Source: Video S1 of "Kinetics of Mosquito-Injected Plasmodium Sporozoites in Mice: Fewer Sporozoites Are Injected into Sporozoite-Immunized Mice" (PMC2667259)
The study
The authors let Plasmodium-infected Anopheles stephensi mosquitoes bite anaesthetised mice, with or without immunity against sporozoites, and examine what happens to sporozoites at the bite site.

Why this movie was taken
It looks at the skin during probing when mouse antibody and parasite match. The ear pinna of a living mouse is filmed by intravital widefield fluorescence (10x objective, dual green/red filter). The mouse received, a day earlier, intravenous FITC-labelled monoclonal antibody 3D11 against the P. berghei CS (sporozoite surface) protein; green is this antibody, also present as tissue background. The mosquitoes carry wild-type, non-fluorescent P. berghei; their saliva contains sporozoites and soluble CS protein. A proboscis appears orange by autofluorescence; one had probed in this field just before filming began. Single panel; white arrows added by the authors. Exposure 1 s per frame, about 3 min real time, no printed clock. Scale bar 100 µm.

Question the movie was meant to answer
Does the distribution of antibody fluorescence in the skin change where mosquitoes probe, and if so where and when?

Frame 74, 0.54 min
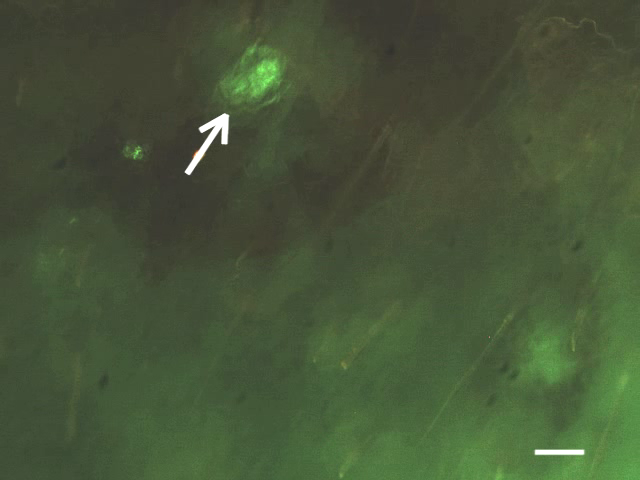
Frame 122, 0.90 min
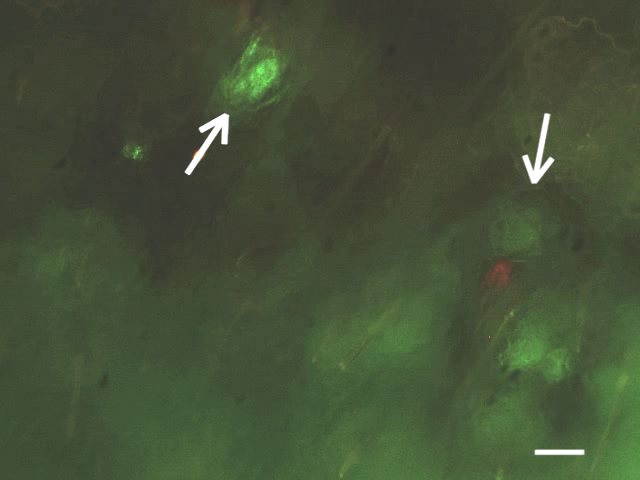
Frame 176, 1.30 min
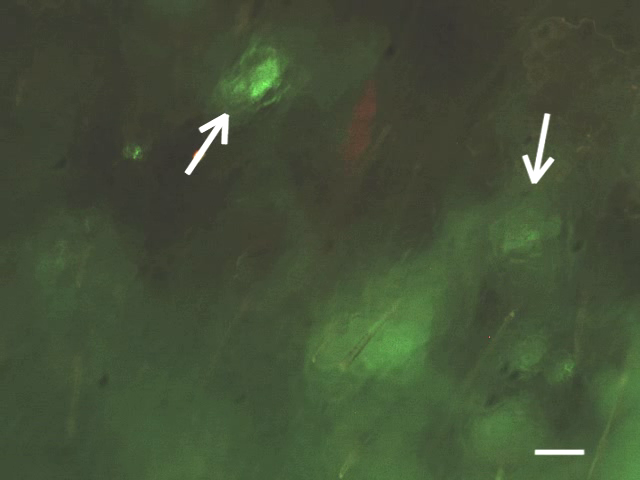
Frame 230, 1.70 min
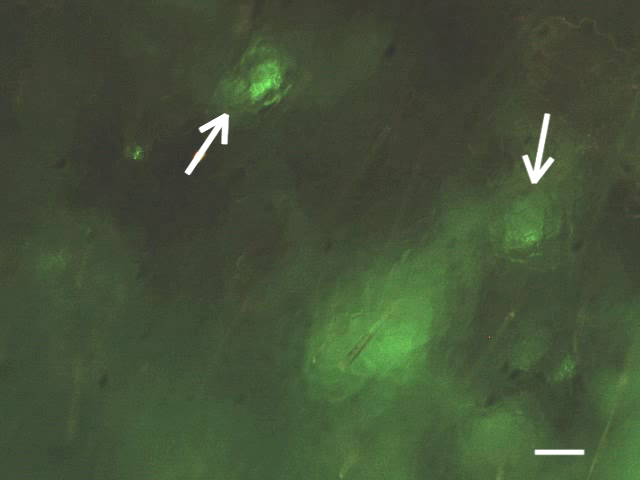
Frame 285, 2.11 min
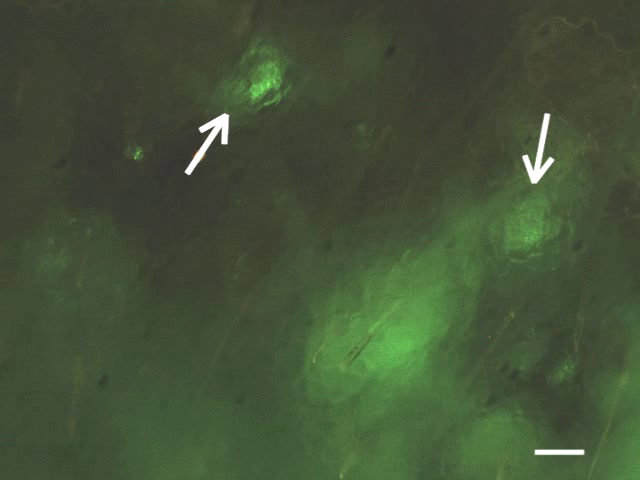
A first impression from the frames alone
A single new antibody patch splits into two adjacent lobes with opposite fates. Seen: the patch that brightens abruptly at 0.54 min resolves into two lobes by 0.85-0.90 min. The larger lobe fades to almost nothing by about 2 min, while the small granular lobe beside it persists to 3.00 min and strengthens slightly. Because the lobes lie within roughly 100 µm, a shared focus or illumination change is a poor explanation for opposite trends. Inference: one probe may leave both unbound or loosely complexed antibody, which disperses, and a compact antigen-rich focus, which is retained. The focus could be cross-linked soluble CS, a clump of antibody-coated sporozoites, or antibody in a confined puncture track.

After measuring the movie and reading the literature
One probe leaves fading and lasting antibody patches
At one of the places where a mosquito probed a mouse carrying fluorescent anti-parasite antibody, the bright patch split into two neighbours: one almost faded away, while a small speckled one stayed in place to the end of the film.

No test that could settle the mechanism (a z-stack, bleaching, or fluorescent parasites) can be run on this movie, and everything below concerns one patch at one probing site.

When a mosquito probes skin carrying labelled antibody against the parasite coat, the source paper shows green densities and reads them as immune complex. This patch, at lower right, is one the authors neither arrow nor describe. It appears about 0.5 min into the movie and by 0.8-0.95 min has resolved into two lobes 60 µm apart. At the end the larger is almost lost in the surrounding skin and the smaller is a cluster of sharp granules. Drift is about a pixel, the lobes are not saturated and remote skin dims only about 9%.

'Opposite fates' is too strong. Both lobes fade at the same rate from 56 to 90 s and their mean excess is equal until about 120 s. The granules do not brighten; they stand out more because the tissue around them darkens. A fairer description is a shared haze that clears, leaving a granular deposit in one lobe only.

The proboscis crossed the future large lobe and ended at the future small lobe, where green rose first. That suggested retention at the tip and loss along the track. The other fresh site speaks against it: its lasting patch lies on the shaft path, roughly 260 µm from the furthest visible end. The rule fits one site of two, and I withdraw it.

What remains most likely is a mixture of loosely held antibody, which dispersed, and a compact deposit, which stayed. The main rival is a change in depth. The large lobe fades in place without a wider halo, but nearby dark spots also lose some contrast, so this is not excluded. The granules sit beside a hair base; in the uninfected control one probe beside a hair base left no granular patch. Neither of two negative controls has a comparable focal gain, though one of them dims by more than half. A diffuse pool far from any visible proboscis also brightened and faded, so simple fluid movement may explain the fading lobe.

The paper reports the precipitate and supports complex formation by staining afterwards. Its Figure 5 shows the early patch and the late remnant, unmarked. Neither it nor the other papers opened describes part of such a signal being lost while part remains. It is a single, small addition to a known effect.

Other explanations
1. Depth or optical change: the large lobe sinks, is compressed or covered, about 25%. FOR: single 10x widefield plane; tissue darkens and deforms during probing; dark spots beside the large lobe lose relative contrast, 0.20 to 0.12. AGAINST: its pattern fades in place, no wider halo, and granules 60 µm away stay sharp. Not excluded without a z-stack.

2. Antibody fluid trapped at a hair opening or between surface cells, about 15%. FOR: the small lobe sits by a hair base; the second site shows polygonal outlines. AGAINST: in S3 a proboscis came beside a hair base and only a thin outline, no granular patch, appeared: 0 of 1.

3. Displacement of labelled fluid, no antigen needed, for the large lobe only. Not excluded. A pool about 290 µm away brightens as the lobe fades (99 to 159, then 119) with no detected orange closer than about 117 px (230 µm) during its rise. Controls show no equivalent, one movie of each kind.

4. Bleaching, saturation, drift, compression: under 5%.

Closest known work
PMC2667259 (source, opened) is nearest: same experiment, same tip precipitate; left as new is only that part of one such density fades within about a minute or two while a granular part lasts. PMC6737240 (Vanderberg 2019 letter, opened): sporozoites trapped in immune complexes with soluble CSP; no kinetics in the passages read. PMC6737248 (reply, search extract only): agglutination at high antibody levels. PMC3521732 (Choumet 2012, opened): saliva bubbles at each mouthpart movement, several sporozoite pools, saliva later dispersed or near hair follicles; no labelled antibody. Five searches were run; none returned a live record of an antibody patch dividing into lasting and lost parts.

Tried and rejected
Tip-versus-track rule: fits 1 of 2 fresh sites, withdrawn. Opposite whole-lobe trends: absent before about 120 s. True brightening of granules: raw values flat. Large lobe displaced or defocused: not seen, but mild depth change stays possible. Focal gains in controls: none comparable. S5 as analogue: no comparable patch. My second-site ROI in checks was placed too low and is not used; the 89 to 159 rise there is from a check. Automatic red detection after frame 72 in a check picked up background and is not used.

